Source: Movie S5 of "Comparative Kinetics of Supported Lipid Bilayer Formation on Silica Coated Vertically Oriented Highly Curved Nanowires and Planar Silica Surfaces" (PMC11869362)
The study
The authors deposit lipid vesicles (POPC, mean diameter about 118 nm) on vertical silica-coated silicon nanowires or on flat silica, in a microfluidic channel, and follow by fluorescence how the lipids behave on each surface. There are no cells.

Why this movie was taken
It is a fluorescence recovery after photobleaching (FRAP) test on the nanowire platform. Vesicles carrying 1% Cy5-DOPE dye-labelled lipid were added first at low coverage, then unlabelled vesicles. The nanowires guide light, so a bright spot is a nanowire tip, seen from above, with at least one dye-labelled lipid or vesicle on that wire. Nanowires are arranged hexagonally. Epifluorescence, single grey channel, one panel; scale bar 20 µm. The frame interval and bleaching time are not given, and it is not certain whether the file begins before or after the bleach.

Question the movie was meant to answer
How does the Cy5 signal on the nanowires change over time in a photobleaching test, and what does this say about lipid mobility?

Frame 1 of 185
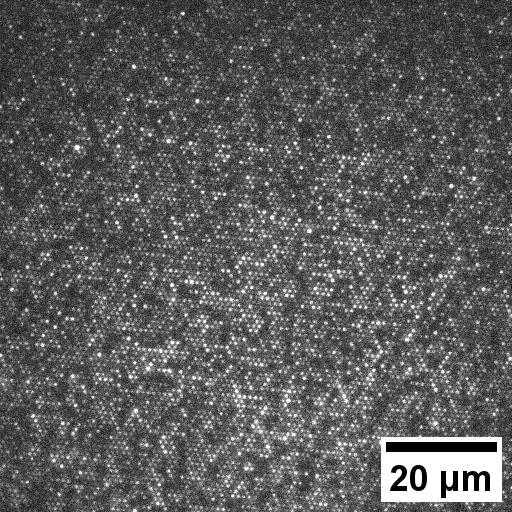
Cy5-DOPE molecules sit in POPC membrane on an array of silica-coated nanowires, and each wire guides their emission to its tip, so every bright spot reports labelled lipid somewhere along that wire. On silica, POPC vesicles typically adsorb, flatten and rupture, and their patches merge into a fluid bilayer in which lipids diffuse sideways. An intact vesicle instead keeps its dye to itself. Unlabelled vesicles were added second, presumably to supply the lipid that completes the bilayer and lets the sparse Cy5-DOPE spread. The test destroys Cy5 in one region: if the membrane is continuous along the wires and across the floor between them, unbleached lipids should diffuse in and relight the wires, whereas isolated vesicles or patches should leave them dark.

At this moment the labelled lipid is widely but unevenly distributed. Many wires glow faintly, fewer glow strongly, and short rows and clusters of lit neighbours alternate with dim ones. This could mean dye has already spread between wires, but uneven vesicle landing would look similar. No sharply bounded dark area marks a bleach; the gradual dimming toward one side probably reflects illumination or coverage. One frame cannot show mobility, so this serves as the starting distribution.

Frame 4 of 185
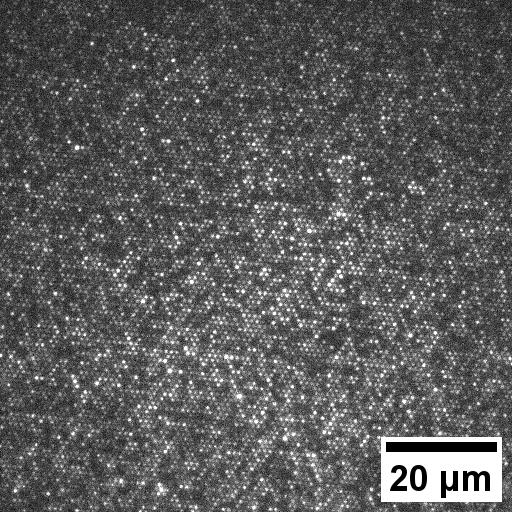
Labelled lipid is already moving between wires. Only about a third of the brightest tips are still among the brightest one frame later; the others dim or go dark while new ones light up, and the overall amount of signal stays the same. The likely cause is sparse Cy5-DOPE diffusing through a fluid POPC bilayer that runs along the wires and across the floor between them, with each wire lighting only while dye is on it. Cy5 blinking could add flicker, but it would tend to relight the same wires rather than redraw whole groups. Exchange is not complete in one frame, so some dye probably stays on a wire, or returns to it, for a few frames.

A few bright wires keep their signal throughout, probably because they hold unruptured vesicles or trapped lipid. This corrects my suggestion that vesicle landing could explain the clusters: most do not last. The one-sided dimming persists despite this exchange, which favours uneven illumination over coverage. No bleached region is visible, so this is motion within the membrane, not recovery.

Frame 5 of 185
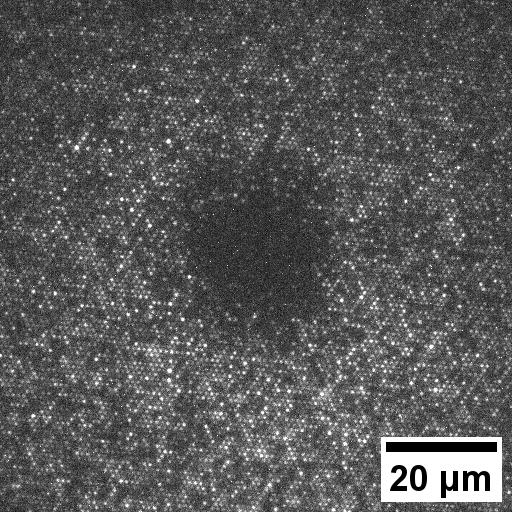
The bleach has happened between these two frames: intense light has destroyed Cy5 on a patch of wires roughly 25 µm across, so the earlier frames were the pre-bleach baseline. Photobleaching kills the dye but should leave the POPC membrane in place, so these wires probably still carry lipid that is simply no longer visible. Nearly all tips in the centre are dark; the few pin-sharp specks there are smaller than a wire tip and are probably camera noise, not surviving dye.

The patch has a ragged margin, where dim and scattered lit wires grade into the unbleached array. This fits a soft-edged bleaching beam, inward diffusion of intact Cy5-DOPE during or just after the bleach, or both; one frame cannot separate them. Outside, most lit wires have again changed, while a few bright ones persist, supporting a mobile majority and a small trapped fraction. Wires relighting from the margin inward would now indicate a connected, fluid bilayer.

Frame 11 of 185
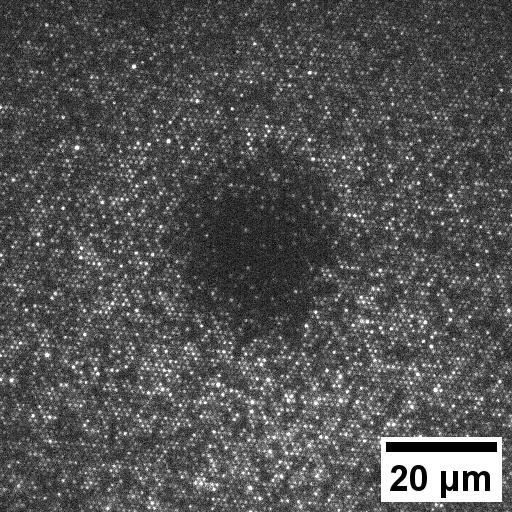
Intact Cy5-DOPE is beginning to enter the bleached membrane. Just after the bleach the central wires are almost empty. Dim, wire-sized spots then appear, mostly near the margin, with the first couple reaching the core within two or three frames and more scattered through it by the end of the interval. Their low brightness suggests one or a few dye molecules per wire. Because each lipid takes its own random walk, a few reach the centre well before the average concentration rises, so recovery starts as isolated wires rather than as an advancing bright wall.

Only about 5% of the signal lost from the inner core has come back, and the patch is still clearly dark with a soft edge. Lipid can probably cross the array along the floor, but each wire is a side branch that it may climb and descend, which would slow its net progress. Some Cy5 could also be returning from a reversible dark state, especially in the core, but the continued reshuffling of lit wires outside favours exchange through connected bilayer. Several bright wires outside the patch have not changed, consistent with a small trapped fraction.

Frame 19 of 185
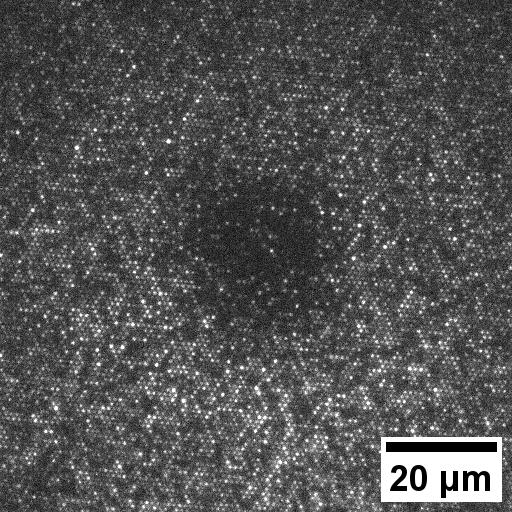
Intact Cy5-DOPE keeps diffusing into the bleached membrane, and the fully dark core is shrinking. Wires around the patch margin that were dark are now dim to moderately lit, and the core holds more wire-sized spots, some of them brighter than before; about 11% of the signal lost from the core has returned. The margin was already several micrometres wide just after the bleach and has broadened only slightly, to about 8 µm, in the direction diffusion predicts: intact lipid walks in while bleached lipid, itself invisible, presumably walks out. The filling is gradual, with no advancing front.

Lit wires in the core change from frame to frame, so the newcomers are mostly visitors moving on rather than dye fixed in place. This, with filling stronger toward the margin than at the very centre, makes recovery from a Cy5 dark state a less likely main cause, though it could still contribute to isolated core spots. A few bright wires outside have held their signal since before the bleach, consistent with trapped lipid. Recovery is still far from complete, so the mobile fraction cannot yet be judged.

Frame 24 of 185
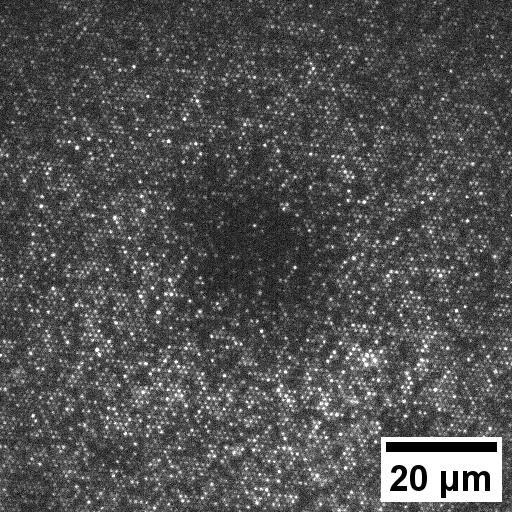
Lipid exchange continues, but the net gain is now modest. The darkest core has contracted somewhat, and its surrounding zone of dim, sparsely lit wires has become broader and less distinct. Slower filling is expected of diffusion: as the concentration gradient flattens, nearly as many intact Cy5-DOPE molecules leave any given wire as arrive, so constant traffic produces little net change. Most lit wires in the core still differ from frame to frame, so the low signal reflects few visitors rather than immobile ones.

Outside the patch, compact groups of bright neighbouring wires appear and dissolve within about a frame, including one beyond the margin that is bright only at the end. These are probably chance gatherings of mobile dye, or single lipids visiting several adjacent wires during one exposure; either requires membrane that connects the wires. A few isolated bright wires, by contrast, have stayed lit throughout this interval, supporting a small trapped fraction, perhaps unruptured vesicles.

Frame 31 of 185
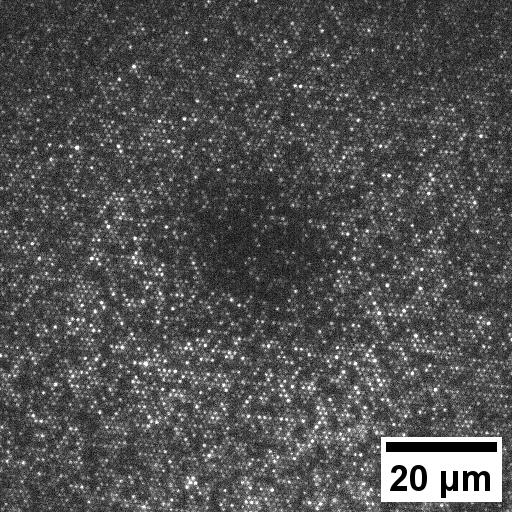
Slow diffusive refilling continues, with only a small net gain. The bleached core is still clearly darker than its surroundings, although its wires now carry somewhat more dim spots and its lower margin blends further into the array. The core's outline shifts from frame to frame, as expected when few Cy5-DOPE molecules are present, so its momentary shape is not meaningful.

Distance probably explains why wires exchange dye quickly while the patch fills slowly: diffusion time grows with the square of distance. Just below and to the left of the patch, one bright group lingers for about three frames while its individual wires change, then disperses. My earlier "within about a frame" was therefore too short for some groups. The larger patch should need far longer, especially if lipids must travel up and down wires.

A few isolated bright wires above and left of the patch hold their signal throughout, again consistent with trapped dye. Recovery remains incomplete, so the final mobile fraction is still unknown.

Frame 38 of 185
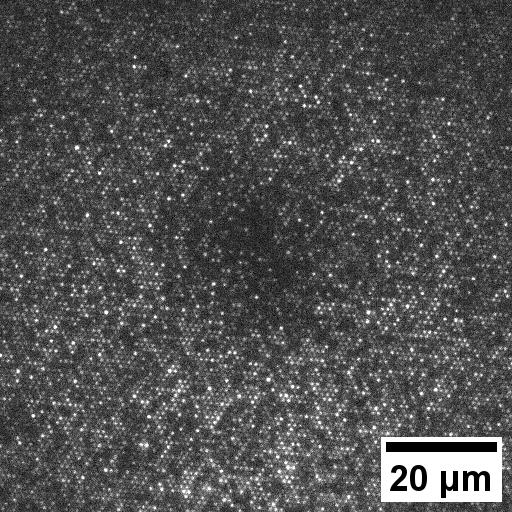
Lateral diffusion continues to refill the bleached membrane. Wires along the patch's flanks and lower margin now more often carry dim to moderate Cy5-DOPE signal, and the darkest core is a smaller remnant with a few lit wires inside it. Much of this contraction appears only in the last two frames, so part of it may be chance fluctuation.

The patch fills from its surroundings while staying centred in the same place. Directed flow of the membrane would have shifted the dark patch, and labelled vesicles landing from solution should have relit core and margin alike. Neither fits, which strengthens the case for random walks through a connected bilayer.

Most lit wires outside have changed again, and bright groups below the patch form and disperse. A few isolated wires above and to its left remain bright, probably holding trapped dye. The centre is still below its surroundings, so the plateau has not been reached.

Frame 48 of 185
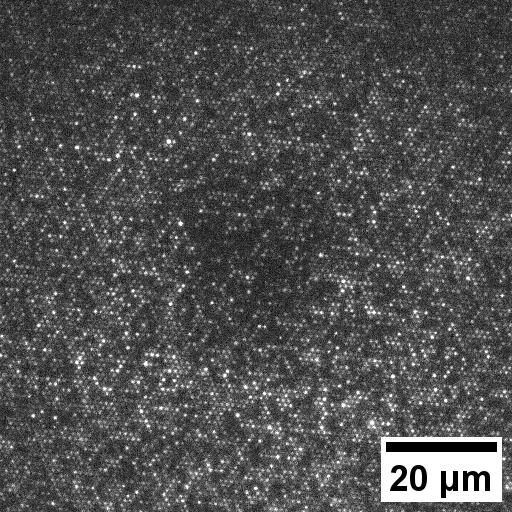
Diffusion brings a clear net gain of Cy5-DOPE into the bleached membrane: averaged over several frames, the core goes from about 18% to about 24% of its lost signal regained. Its outline still fluctuates and the array outside remains plainly brighter. More core wires are lit at any moment, though far fewer than outside, so the growth lies in the number of visits.

Lit wires in the core keep changing, so the low signal reflects a shortage of intact dye, not membrane that lipids cannot enter. At the patch's lower right margin, a bright group lasts through the final three frames while its individual wires change. Its lipids are probably wandering among neighbouring wires, dispersing more slowly than they hop.

Three wires above and to the left of the patch remain bright, consistent with trapped dye. The array outside is now roughly a tenth dimmer than just after the bleach, which suggests that the imaging light is slowly destroying Cy5. With the deficit still present, slow diffusion and a partly immobile fraction cannot yet be separated.

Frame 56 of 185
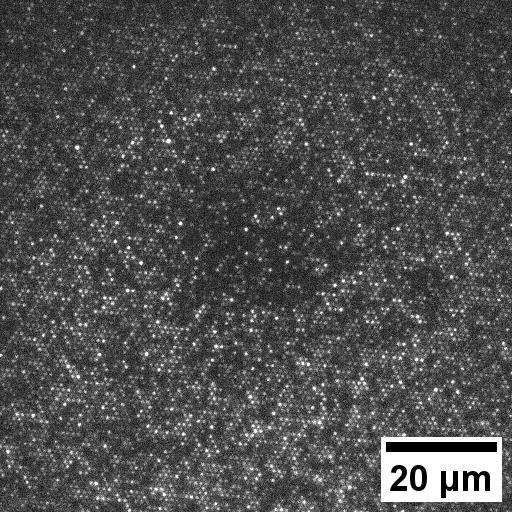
Cy5-DOPE keeps entering the bleached membrane by diffusion, with a small net gain: about 26% of the lost core signal is back, against 24% at the start of the interval. The dark core changes outline from frame to frame and is still visible at the end, although more lit wires cross it, several as bright as typical wires outside. Those wires are therefore still coated and still guide light well. The deficit lies mainly in how many wires hold intact dye at once, as expected if bleaching destroyed fluorophores but left the bilayer in place.

Below the core, a sparsely lit zone in the middle of the interval is more evenly filled by the end, but this is close to the normal flicker. A small dark gap also opens in the array to the right of the patch and lasts several frames, probably a chance shortage of sparse dye.

Two bright wires above and left of the patch persist, probably with trapped dye. One at its left margin is lit at both ends of the interval but goes dark between, so repeated visits or blinking explain it better.

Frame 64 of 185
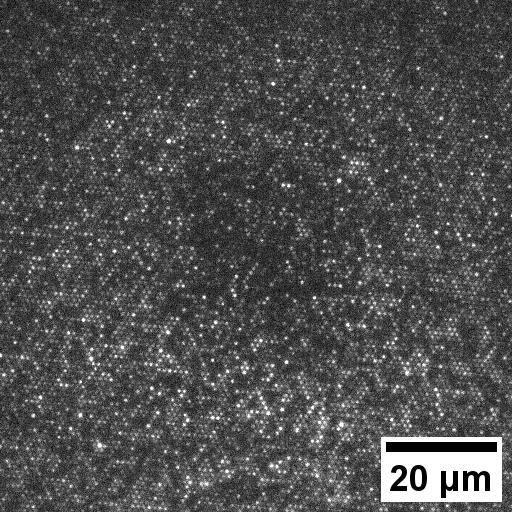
Diffusion still adds Cy5-DOPE to the bleached membrane: averaged over several frames, about 30% of the core's lost signal is back, up from 26%. Single frames hide this, because the core is still short of lit wires and its darkest part changes outline. By the end, short rows of lit wires cross its lower part, while the bright wires seen in the upper core at the start have gone dark. Individual lipids pass through, yet slightly more arrive than leave, so the population grows without any wire keeping its dye.

The small dark gap to the right of the patch refilled within a few frames, supporting a chance shortage rather than bare or disconnected wires. It also shows the effect of scale: a gap a few micrometres wide closes quickly, while the much wider bleached patch persists in the same array.

Two bright wires above and left of the patch still hold their signal, consistent with trapped dye. The plateau remains undetermined.

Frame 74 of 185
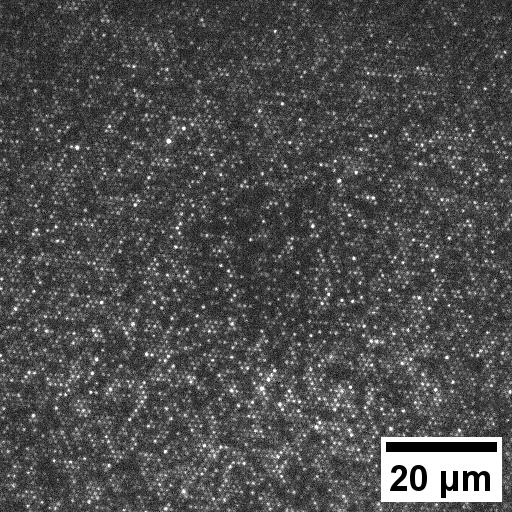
Lateral diffusion is still eroding the bleached deficit, now slowly: averaged over several frames, about 32% of the lost core signal is back, up from 30%. Midway through the interval the core is plainly short of lit wires, but by the end Cy5-DOPE reaches most of it, leaving a narrower, fainter dark area still centred in the same place. Much of that last narrowing is within the frame-to-frame fluctuation.

The bright groups below the patch keep dispersing and re-forming on other wires. The array well outside the patch has lost about 15% of its signal since just after the bleach, a steady decline that fits slow bleaching by the imaging light. A falling signal outside also shrinks the contrast, so a fainter patch does not by itself prove that dye has entered; the rise in the core's own signal does.

The two wires above and left of the patch hold their signal while their neighbours change, consistent with trapped dye. A wire at the patch's upper right margin also stays lit in every frame of this interval, so it probably holds dye too.

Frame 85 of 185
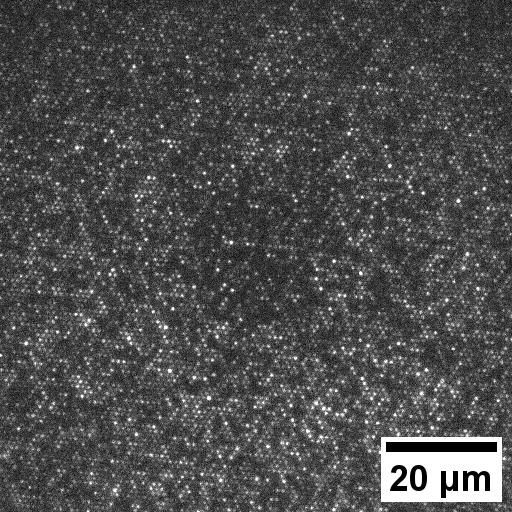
Cy5-DOPE keeps moving through the bleached membrane, but the core's own signal has almost stopped rising, at about 32% of what was lost. Lit wires cross different parts of the core from frame to frame, and its dark area is broad again by the end. The surroundings meanwhile fade further, to about four fifths of their level just after the bleach. Imaging light is probably now destroying intact dye in the core nearly as fast as diffusion delivers it, so the contrast narrows mainly because the surroundings dim. A partly immobile fraction remains possible. Bright groups below the patch strengthen mid-interval before redistributing, which is exchange on top of that slow decline.

The more informative change is at the wire on the upper right margin. After staying lit for well over a dozen frames, it drops out about three frames before the end, returns briefly, and is ordinary by the last frame. Its trapped dye may have bleached, blinked or escaped into the bilayer; the frames cannot distinguish these. The two persistent wires above and left of the patch both stay bright, apart from a dip in the brighter one at the very end.

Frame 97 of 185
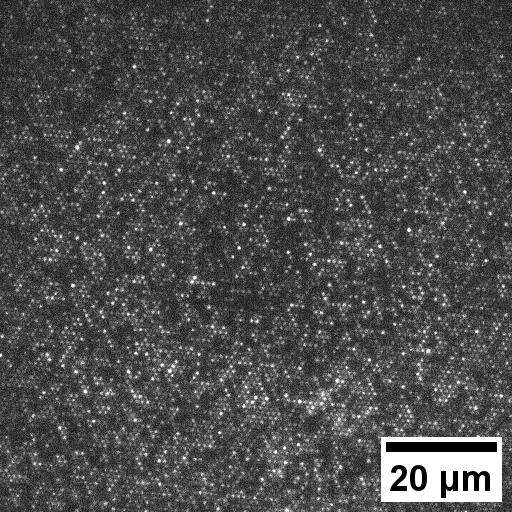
Lateral diffusion continues to carry Cy5-DOPE through the bleached membrane, and the patch differs from its surroundings slightly less than at the start of the interval. The core is still dark midway through, but by the end its upper part holds scattered lit wires, leaving the clearest deficit in its lower part. Averaged over several frames, the core holds about a third of its lost signal, a gain of only one or two per cent, and the dark area shifts from frame to frame. Delivery by diffusion and loss to the imaging light are probably close to balance.

Below and right of the patch, wires that are sparsely lit mid-interval gain a compact bright group in the last three frames. This fits mobile dye gathering there by chance rather than a fixed deposit.

Two wires above and left of the patch stay bright while their neighbours change, consistent with trapped dye. The brighter one has recovered from its dip at the start of the interval, so that dip was not permanent loss; blinking or a fluctuating number of dyes on the wire could explain it.

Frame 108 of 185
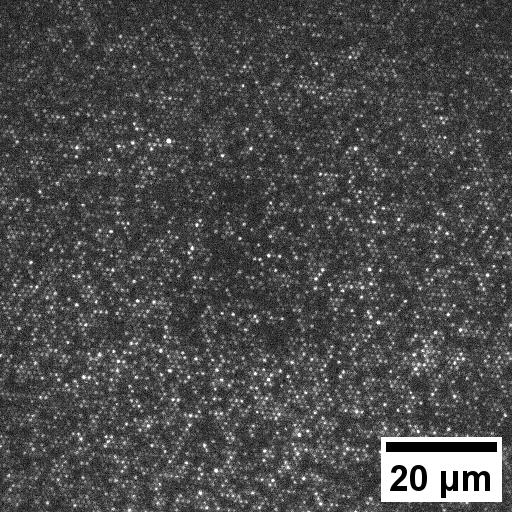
Cy5-DOPE keeps circulating through the bleached membrane without a net gain over this interval: averaged over several frames, the core stays at about a third of its lost signal. The core is still short of lit wires at the end. Its deficit, clearest in the lower part last time, again includes the upper part, while a short row of lit wires crosses below. That earlier upper filling was therefore mostly passing dye. The surroundings continue to fade, to a little over three quarters of their level after the bleach, so holding steady in the core means dye is still arriving to replace what the imaging light destroys.

The compact group below and right of the patch breaks up early, and bright wires then gather elsewhere, including a new group farther right at the end. This supports mobile dye rather than a fixed deposit there.

The persistent wires above and left of the patch stay bright. The leftmost is slightly weaker in the last frame alone, which is within ordinary fluctuation.

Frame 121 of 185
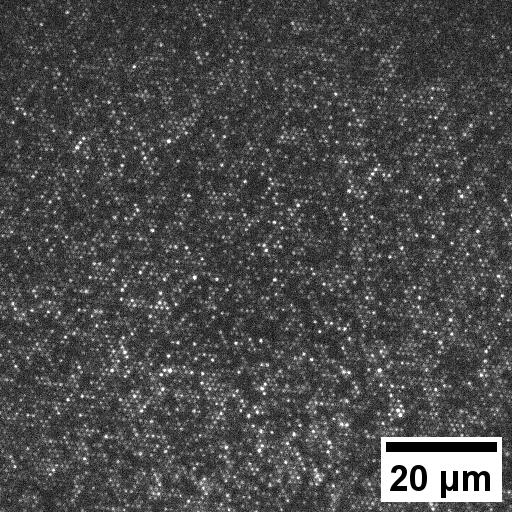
Diffusing Cy5-DOPE now reaches most of the bleached membrane, and the remaining deficit is hard to outline. The core is still short of lit wires partway through, but its darkest part shifts between frames. By the end, moderately lit wires cross its upper and middle parts, leaving only a faint shortage lower down. The gain is real when several frames are averaged: the core rises from about 33% to about 37% of its lost signal, while the surroundings fade little. Diffusive delivery therefore outpaced imaging bleaching here. About 60% of the original difference between patch and surroundings has now closed.

The new bright group far to the right disperses and its site is sparsely lit by the end, again fitting mobile dye.

The persistent wires above and left of the patch remain lit throughout, with small fluctuations in brightness that reverse within a few frames. Such reversals fit several dyes held on one wire, with blinking or visiting lipid added, better than stepwise loss.

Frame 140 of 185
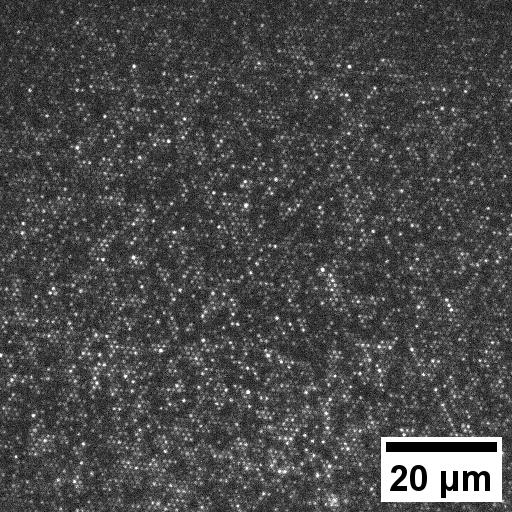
Cy5-DOPE is now spread through the bleached membrane so widely that no single frame gives the patch a reliable boundary. The core is short of lit wires midway and again just before the end, but the shortage moves between its upper and lower right parts. By the end, lit wires cross the whole core, and the remaining dark gaps resemble those elsewhere in the array. Averaging many frames, however, still reveals a broad, shallow deficit over the old patch. The core's signal has levelled near 38% of what was lost while the surroundings keep fading, so imaging bleaching now accounts for much of the shrinking contrast. A small immobile fraction cannot be excluded.

Exchange remains fast: a short chain of bright neighbours at the lower right margin appears only in the last two frames.

The persistent wires above and left are still lit. The leftmost dips for about four frames early in the interval and recovers, so reversible changes such as a dark state or visiting dye explain that dip better than bleaching.

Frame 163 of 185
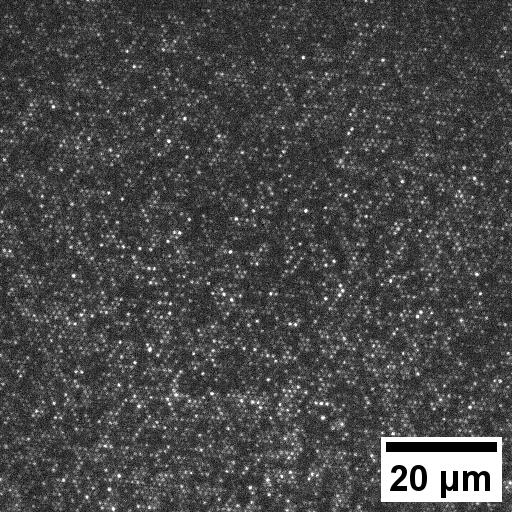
Cy5-DOPE keeps exchanging across the whole membrane, and in single frames the former bleached patch no longer behaves as a separate region. Lit wires cross its core at both ends of the interval, and the small dark gaps between them move from frame to frame. A comparable gap, bordered by bright wires, appears below the patch by the end, in an area that still held scattered dye shortly before. Sparse lipids wandering at random can leave gaps as dark as any in the core, so only an average over many frames shows the shallow deficit that remains there.

That average no longer rises: the core stays at 36 to 38% of its lost signal while the surroundings fall to about 70% of their level after the bleach. Bleaching by the imaging light has probably overtaken what diffusion can still deliver.

The chain of bright neighbours at the lower right margin disperses early, and another short chain forms near there at the end, as expected for mobile dye. The persistent wires above and left are still lit at both ends; the leftmost is dimmer by the end, consistent with a small trapped fraction slowly losing dye.

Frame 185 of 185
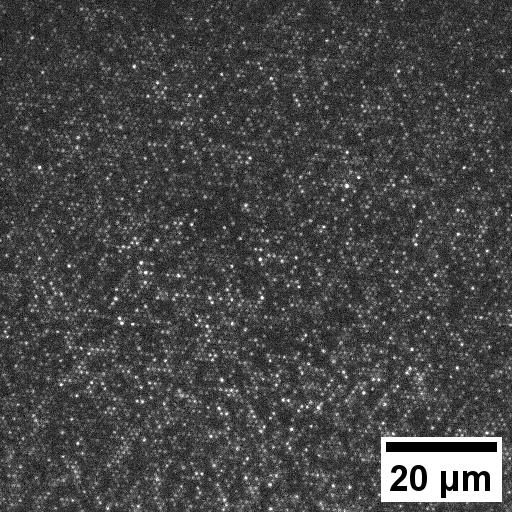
Cy5-DOPE is still exchanging across the array at the end of the movie, with no lasting net change in the former bleached patch. The dark gap below the patch fills within a few frames, while others open in the upper core and to its lower right. Such gaps come and go, as expected when sparse lipids wander independently. Averaged over frames, a shallow deficit remains: the core has regained a little over a third of its lost signal, and about two thirds of its difference from the surroundings has closed. The array outside has meanwhile lost about a third of its signal since the bleach, most where it is brightest, as bleaching by the imaging light would do.

Of the three persistent wires above and left of the patch, the upper one stays bright; the leftmost is dimmer and fluctuates; the third flickers and falls to background, as if its last few dyes bleached or escaped.

Overall, the gradual relighting of nearly empty wires, around a patch that stayed in place, supports a fluid bilayer connecting the wires, with most labelled lipid mobile. Free diffusion alone would leave much of the remaining deficit this soon after so wide a bleach, so the deficit does not require immobile lipid, although a small immobile fraction is possible.

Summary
POPC membrane coats silica nanowires and probably the floor between them. Sparse Cy5-DOPE diffuses within it, lighting each wire it visits because the wire guides light to its tip. In frames 1–4, before bleaching, only about a third of the brightest wires stay among the brightest from one frame to the next, so most dye is already mobile. Between frames 4 and 5, bleaching destroys Cy5 on a patch about 25 µm wide (28 µm at half depth), presumably leaving the membrane in place. Dim wires reappear from frame 7, mostly near the margin but also in the core. Averaged over several frames, the core regains about 11% of its lost signal by frame 19, 18% by 38, 30% by 64 and 37% by 121, with flatter stretches, around a fixed centre. It then stays level. The surroundings fade throughout, to about two thirds of their post-bleach level, most where the array is brightest, so imaging bleaching works against recovery. By about frame 140 no single frame shows a boundary, but averages still show a broad, shallow deficit. The frame interval is unknown.

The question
Cy5 signal is lost from the patch at frame 5 and returns gradually, wire by wire. Together with the exchange of lit wires, this supports a fluid bilayer connecting the wires, with most labelled lipid mobile; isolated vesicles would have left the patch dark. The movie answers this clearly: frames 1–4 (exchange), 5 (bleach), 7–24 (early entry), 24–121 (slow filling). In quantity, the core ends with a little over a third of its lost signal back, but about two thirds of its difference from the fading surroundings has closed. Simple diffusion plus uniform fading reproduces most of the course at about 0.8 µm² per frame; without the frame interval this cannot be given per second. That model leaves the late core slightly too bright, so stronger imaging bleaching there or an immobile fraction of roughly a tenth could account for the rest. The fraction is poorly constrained.

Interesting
1. A few wires stay bright while their neighbours change. Of three above and left of the patch, one is bright in every frame, one dims late, and one flickers out after about frame 160. A wire at the upper right margin stays lit from frame 64 to 81, then loses its dye. These may hold unruptured vesicles or membrane defects. Sure of persistence, unsure of cause. A camera defect is unlikely: their spots have the size of other wire tips, and the same positions look ordinary in another movie of the study. Test: locate vesicles with a content dye.

2. Bright neighbours form groups and short rows that disperse within one to a few frames, including groups at frames 24, 46–48 and 108. One lipid may visit several wires per exposure, or lipids may gather by chance. Fairly sure they are transient. Test: vary exposure and compare spatial correlations with simulated random walks.

3. Wires exchange much of their dye within a frame or a few, yet the patch takes over a hundred frames to fill. Distance largely explains this: at 0.8 µm² per frame, the 1 µm between wires takes less than a frame, and the 14 µm patch radius about 60. Some wires keep dye longer than this predicts, perhaps because lipid lingers on or returns to a wire. In another movie of the study, with no wire lattice and probably on flat silica, a patch refills at about 1.7–2 µm² per frame, so wires may slow net travel about twofold if both movies share a frame interval. Unsure. Test: vary bleach size and wire length at a known frame interval.

